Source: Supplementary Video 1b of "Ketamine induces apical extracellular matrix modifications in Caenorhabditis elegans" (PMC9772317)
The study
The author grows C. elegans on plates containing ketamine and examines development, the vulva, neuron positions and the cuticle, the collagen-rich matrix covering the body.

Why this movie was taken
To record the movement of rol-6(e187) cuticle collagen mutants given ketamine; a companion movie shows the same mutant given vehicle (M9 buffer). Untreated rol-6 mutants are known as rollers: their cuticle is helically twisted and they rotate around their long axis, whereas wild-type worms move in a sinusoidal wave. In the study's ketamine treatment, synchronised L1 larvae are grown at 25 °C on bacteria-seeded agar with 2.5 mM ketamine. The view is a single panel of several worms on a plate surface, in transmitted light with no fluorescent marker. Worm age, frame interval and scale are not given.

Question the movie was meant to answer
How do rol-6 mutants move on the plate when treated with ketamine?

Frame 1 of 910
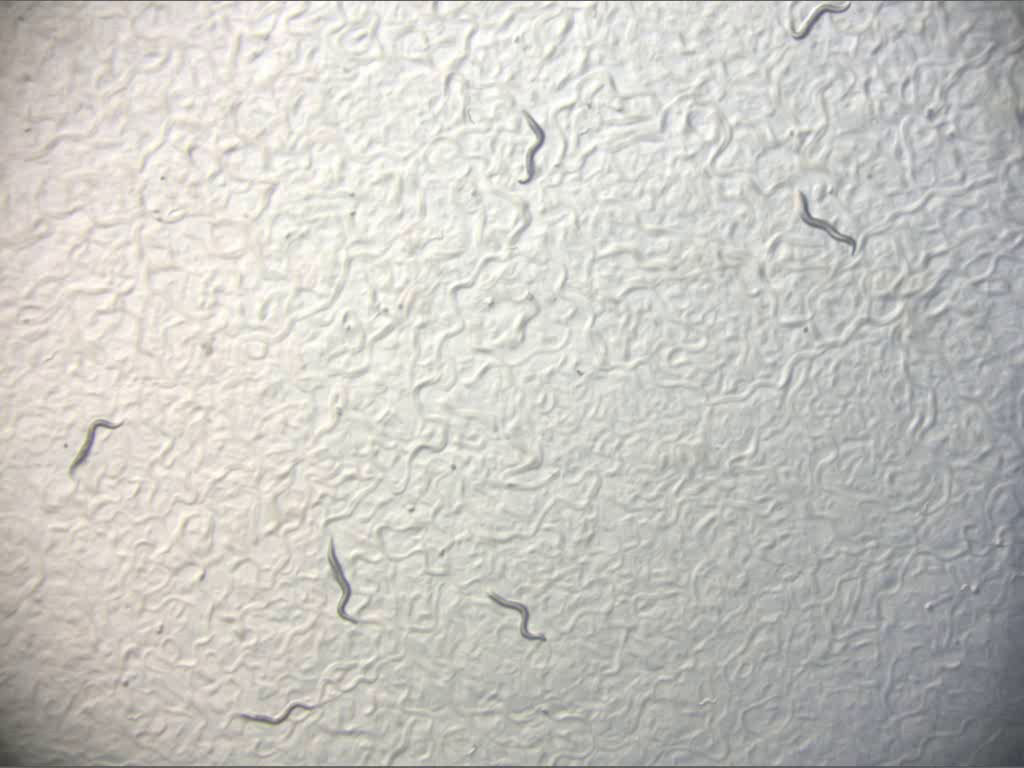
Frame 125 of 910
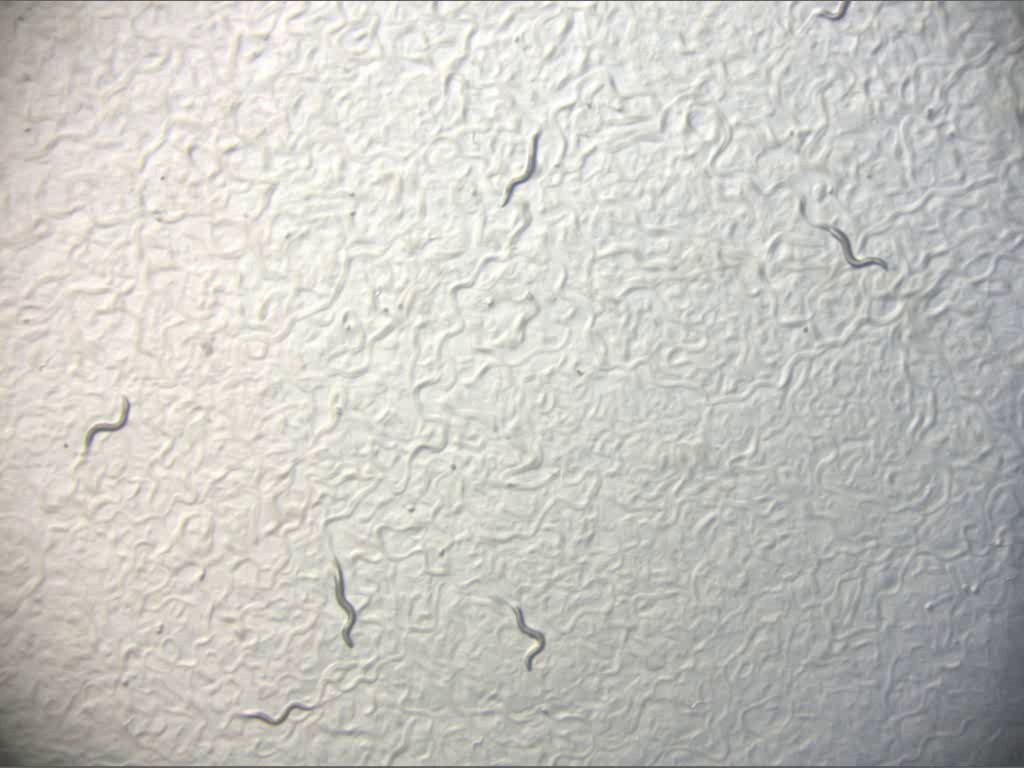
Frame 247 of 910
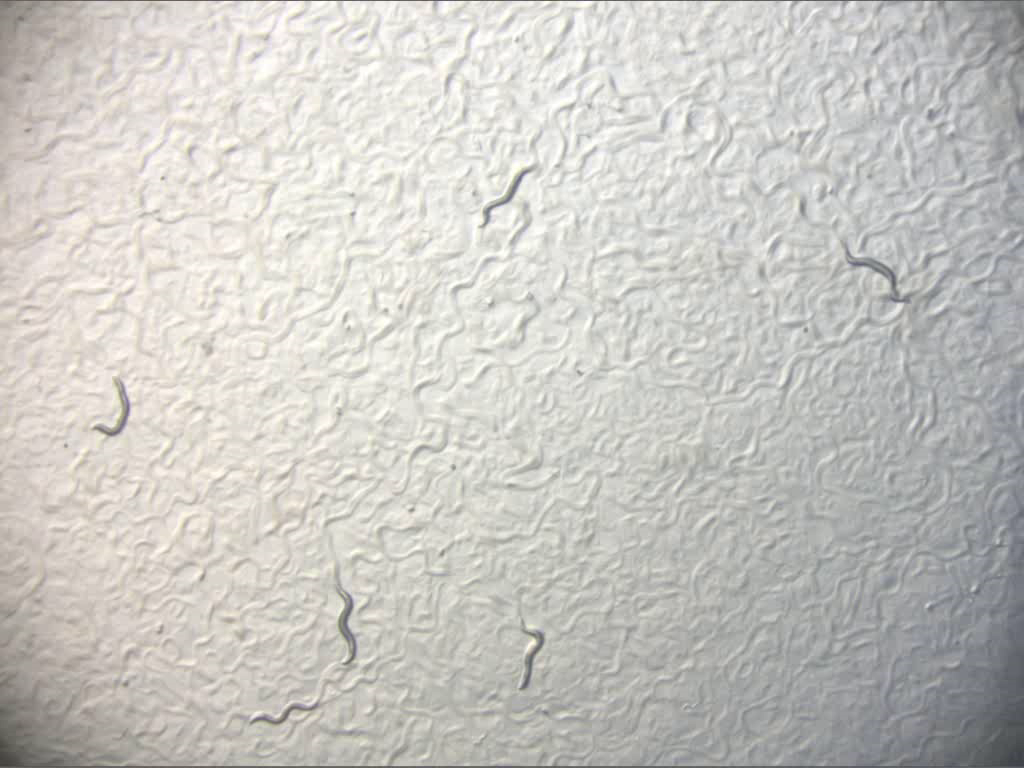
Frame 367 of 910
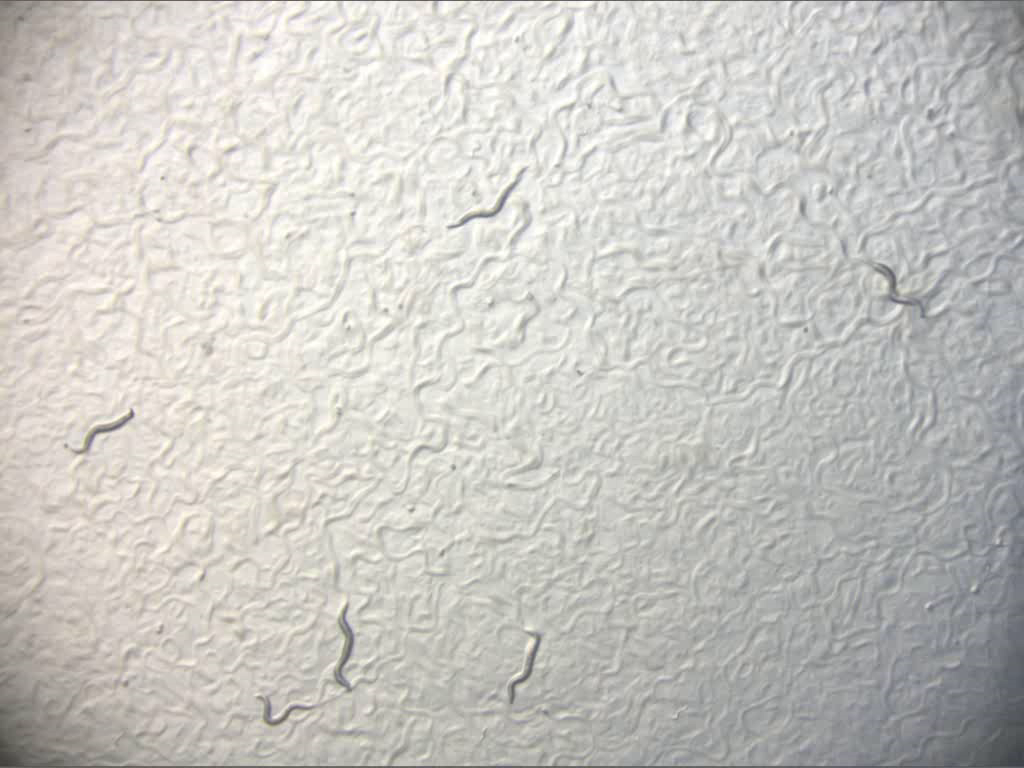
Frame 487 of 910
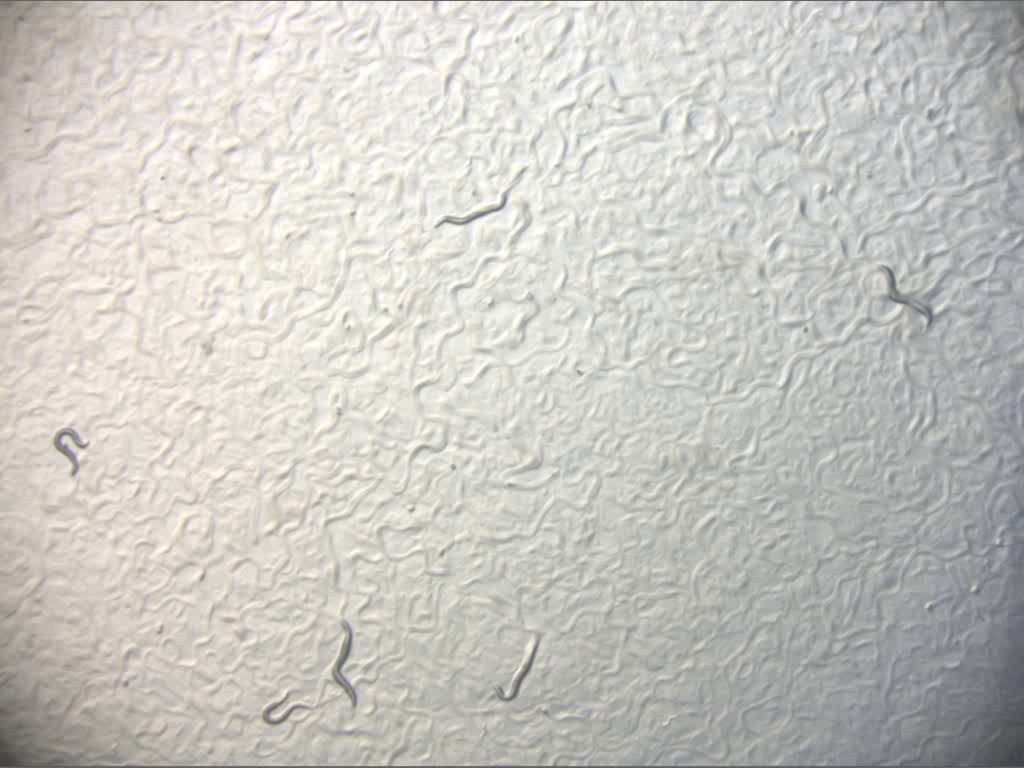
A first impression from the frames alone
Putative rol-6 rollers make planar, alternating bends and hold open paths. The frames show S-shaped bends to both sides, bodies passing through bends that stay nearly fixed on the agar, and no closed circle. The lower central worm advances more than a body length on almost one heading. Untreated rol-6 worms are known to rotate and usually circle, so a twisted animal should not easily keep its bends in the plate plane. I infer that the twist is reduced, or that neural drive changes the gait while the twist remains. Growth stage, and larval versus adult exposure, are further explanations.

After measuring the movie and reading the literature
Ketamine-treated roller worms crawl in ordinary waves
In one movie, all six trackable ketamine-treated worms with a collagen mutation made S-shaped waves to both sides, whereas most worms in the presumed untreated movie curled and circled, as the source paper already reports and counts.

What cannot be tested here comes first: the movie does not resolve cuticle ridges, nerve cord or stage, so it shows a gait, not its cause. Its identity also rests on file order.

A rol-6(e187) worm has a helically twisted cuticle, turns about its long axis, curls into a C and circles (established knowledge). In the presumed ketamine movie, 6 of 6 trackable worms instead make S-shaped waves to both sides, and 5 of 6 travel 0.9-1.4 body lengths net; one shuttles back and forth. Midlines bend more than 30 degrees both ways in 91% of cases, with per-worm bias 0.17-0.32, where 1 is a pure C. The same code finds circling in the presumed vehicle movie: 19 of 21 tracks have bias above 0.75. The lower central worm keeps almost one heading.

Some measurements limit this. Two of 21 vehicle tracks are S-shaped, and displacement overlaps between plates. Two treated worms spend more distance reversing than advancing. At a strict 60-degree threshold only 2 of 6 treated worms are mostly two-sided, though 6 of 6 are at 15-45 degrees. Following one's own track is equally good in circling worms, so that part of the first reader's argument fails. The rol-9 pair is mixed: 8 of 13 treated and 2 of 9 vehicle tracks are S-shaped, in line with the weaker effect in Fig 7c.

Of the first reader's two readings, reduced twist is the better supported, by the paper and not the movie: muscle rows look aligned in one treated rol-6 animal (Fig 8), and only the two right-handed rollers of six mutants respond. Since that animal was a wild-type-like mover, the image links twist and gait but does not prove cause.

Age is the main rival. Only 18% of treated wild-type worms are adult at 54 h against 100% of controls, many rollers begin late, and the Methods give no stage for scoring. Similar lengths in the rol-6 movies (84 and 85 pixels, zoom unknown) weigh against it. Size does not predict bias among treated worms, but with n=6 and n=13 this excludes little.

The finding is what the movie was published to show: 25% rollers after ketamine against 100%. The nearest independent result, which I opened, is genetic suppression of rol-1 rolling with a slight twist left (PMC7341120). The observation is genuine but already reported, so interest is low; stage-matched scoring of gait and twist in the same animals remains undone.

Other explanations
1) Delayed growth, worms not yet at a rolling stage. For: only 18% of treated wild type are adult at 54 h against 100%; many Rollers begin late; Methods give no stage for Rol scoring. Against: rol-6 movie lengths similar (84 v 85 px, zoom unknown; treated slightly thinner, 8.5 v 9.7 px); Fig 8d animal has a marked vulva; four other mutants keep rolling; the author says 2.5 mM avoids severe delay. Test run: within treated rol-9, smaller worms are not the less twisted-looking ones (bias against length, rho -0.21, p=0.48, n=13), and in treated rol-6 rho -0.54, p=0.27, n=6; too few to exclude it. Treated rol-9 are shorter than vehicle (101 v 144 px, zoom unknown), which favours delay there. About 25% as main cause. 2) Neural or muscle effect with twist intact: against, selectivity and Fig 8d; about 7%. 3) Field selection or swapped files: about 3%; Fig 7a,b show the same contrast, and the paper's 25% rollers means a field of six with none is plausible (0.75^6 about 18%, assuming random choice).

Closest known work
PMC9772317 (source, opened): same result, counted; nothing new is left except bend-bias numbers for its videos. PMC7341120 (opened at search terms), nearest independent: natural CB4856 X (col-182) suppresses rol-1 rolling and circling while 'a slight helical twist' remains; same outcome, but genetic and in rol-1, a left roller by the source paper. PMC7915421 (opened at search terms): dpy-23 suppresses rolling in a strain carrying mutant ROL-6, with less ROL-6::GFP; genetic, no drug. PMC11304992 (opened at search terms): tpst-1 suppresses rol-6(gf); many Rollers start late. PMC13370748 (abstract only): editing unrolls rol-6(gf). PMC1205736 could not be opened.

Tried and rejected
Fixed dark threshold picked up agar tracks; replaced by a temporal background. Sliding residual does not separate conditions. Residual handedness: four of six treated worms have median net right turn of 23-31 degrees, but direction assignment is unreliable with reversals and vehicle worms give both signs; no claim. Full-body roll from shading: not resolvable; dark/bright flips of the lower right worm may be lighting angle. Size as a stage proxy: no significant relation with bias in any of 4 movies.

